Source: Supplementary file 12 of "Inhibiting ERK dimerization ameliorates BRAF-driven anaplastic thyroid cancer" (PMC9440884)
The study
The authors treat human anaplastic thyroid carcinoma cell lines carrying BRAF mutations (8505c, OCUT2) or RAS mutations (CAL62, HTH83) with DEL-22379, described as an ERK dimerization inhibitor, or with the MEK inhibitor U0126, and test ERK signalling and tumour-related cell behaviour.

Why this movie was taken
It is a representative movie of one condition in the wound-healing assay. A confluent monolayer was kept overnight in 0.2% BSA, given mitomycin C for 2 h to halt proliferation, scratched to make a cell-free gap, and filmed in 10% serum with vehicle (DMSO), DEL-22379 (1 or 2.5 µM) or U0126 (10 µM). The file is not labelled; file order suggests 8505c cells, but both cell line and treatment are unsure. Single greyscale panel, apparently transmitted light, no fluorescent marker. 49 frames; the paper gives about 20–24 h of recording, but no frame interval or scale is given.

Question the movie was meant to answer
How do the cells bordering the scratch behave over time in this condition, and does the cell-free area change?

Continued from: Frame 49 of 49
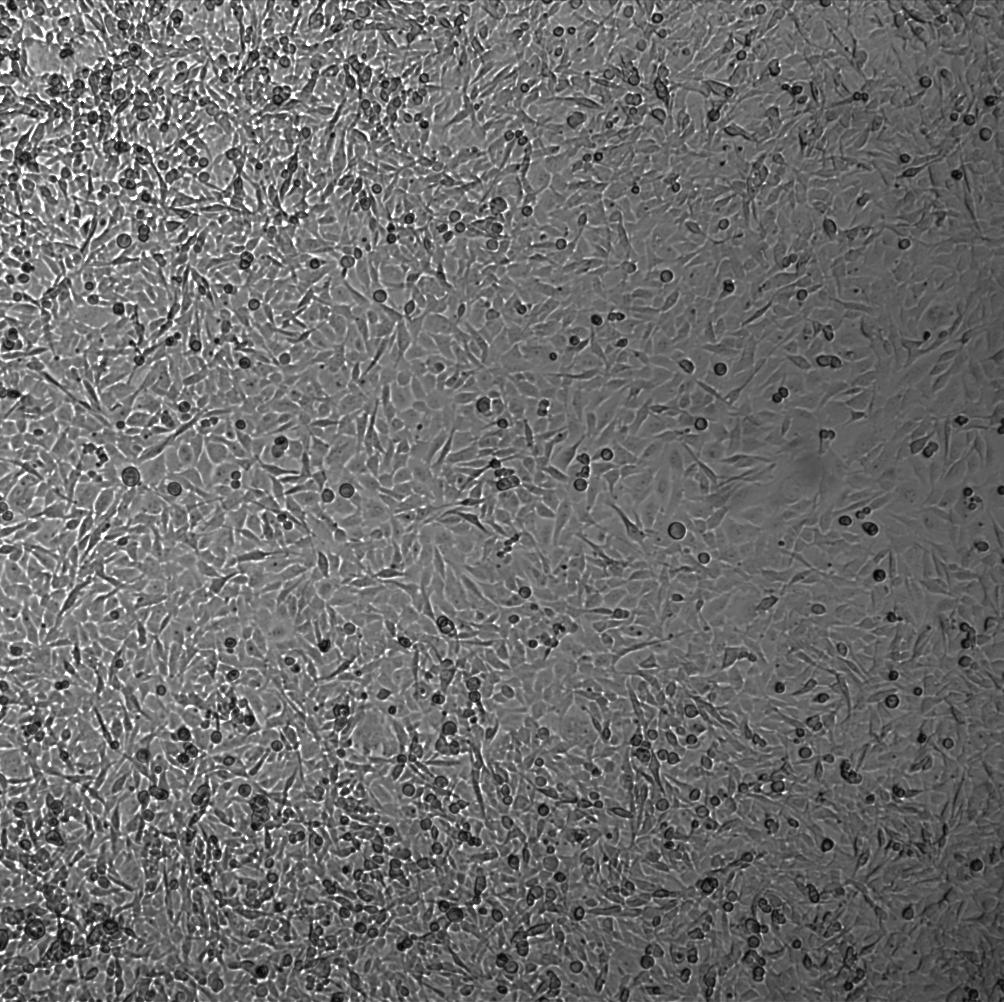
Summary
Freeing a border from its neighbours lets these carcinoma cells spread and crawl into the gap, while followers behind flatten and move with them. The rapid, fan-like protrusions fit actin-driven lamellipodia gripping through integrins, though neither was labelled. If 49 frames cover 20–24 h, each frame is roughly 25–30 min. The borders began spreading by frame 4 (about 1.5 h) and had roughly halved the gap by frame 17 (about 7–8 h). By frame 29 (about 12–14 h), roughly a fifth to a quarter of the original width remained along the middle.

Leaders were repeatedly replaced, and weakly attached cells left the margins. One kept a steady heading along the gap for many frames, faster than either front advanced, yet was overtaken because it was not crossing. The sheets first met by frame 32 (about 13–15 h), then bridged at several sites, leaving pockets by frame 38. Crawling cells filled nearly all of these by frame 45 (about 18–22 h). The merged layer kept rearranging without visible heaping. Migration and spreading dominated, with probable limited division and death alongside.

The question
The movie clearly answers the descriptive question: border cells protrude, migrate collectively and sometimes singly, and the cell-free area shrinks almost to nothing. Frames 1, 17 and 29 show both margins advancing at a fairly steady pace; frames 32 and 38 show contact and pockets; frames 45 to 49 show near-complete closure. A sparse patch in the farther opening leaves full closure uncertain.

It only partly addresses the study. Three neighbouring, equally unlabelled movies start with gaps of similar width but still have roughly a tenth, a quarter and a tenth of it open at frame 49. All four close at similar speeds until about frame 17; the other three then slow more, to about half to three-quarters of their early rate, while this one keeps almost nine-tenths until frame 29. This is therefore the fastest of the four, as an untreated culture might be, but single fields without labels cannot show that. Nor does closure exclude an inhibitor: in dermal fibroblasts, 10 µM U0126 did not significantly slow closure, while 20 µM did (PMC7529912).

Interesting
First, rounded cells become close pairs that sometimes flatten (from frames 19–24 on, then frames 32–38, 45 and 49), while some large round cells persist, one near the first bridge for about eight frames. Mitomycin C may leave some cells dividing and others arrested or dying. I am fairly confident of some division, less of arrest. Histone-labelled live imaging with EdU and a caspase reporter would test this.

Second, opposing sheets meet without visible heaping yet keep moving (frames 32–49). Contact may still restrain protrusion despite malignancy. Confidence is moderate, since transmitted light could miss thin overlaps. Confocal imaging of differently labelled sheets, with cadherin perturbation, would help.

Third, dark, rounded cells increase deep in both sheets, by roughly half or more between frames 1 and 29 and little after about frame 43. Crowding may promote extrusion, death or mitotic rounding, but uneven seeding, drifting detached cells or mitomycin damage could contribute. A neighbouring movie shows a similar rise, so it is not special to this condition. Confidence is low to moderate. Counting rounded cells against local density, with viability and phospho-histone H3 staining in unwounded controls, would separate these.

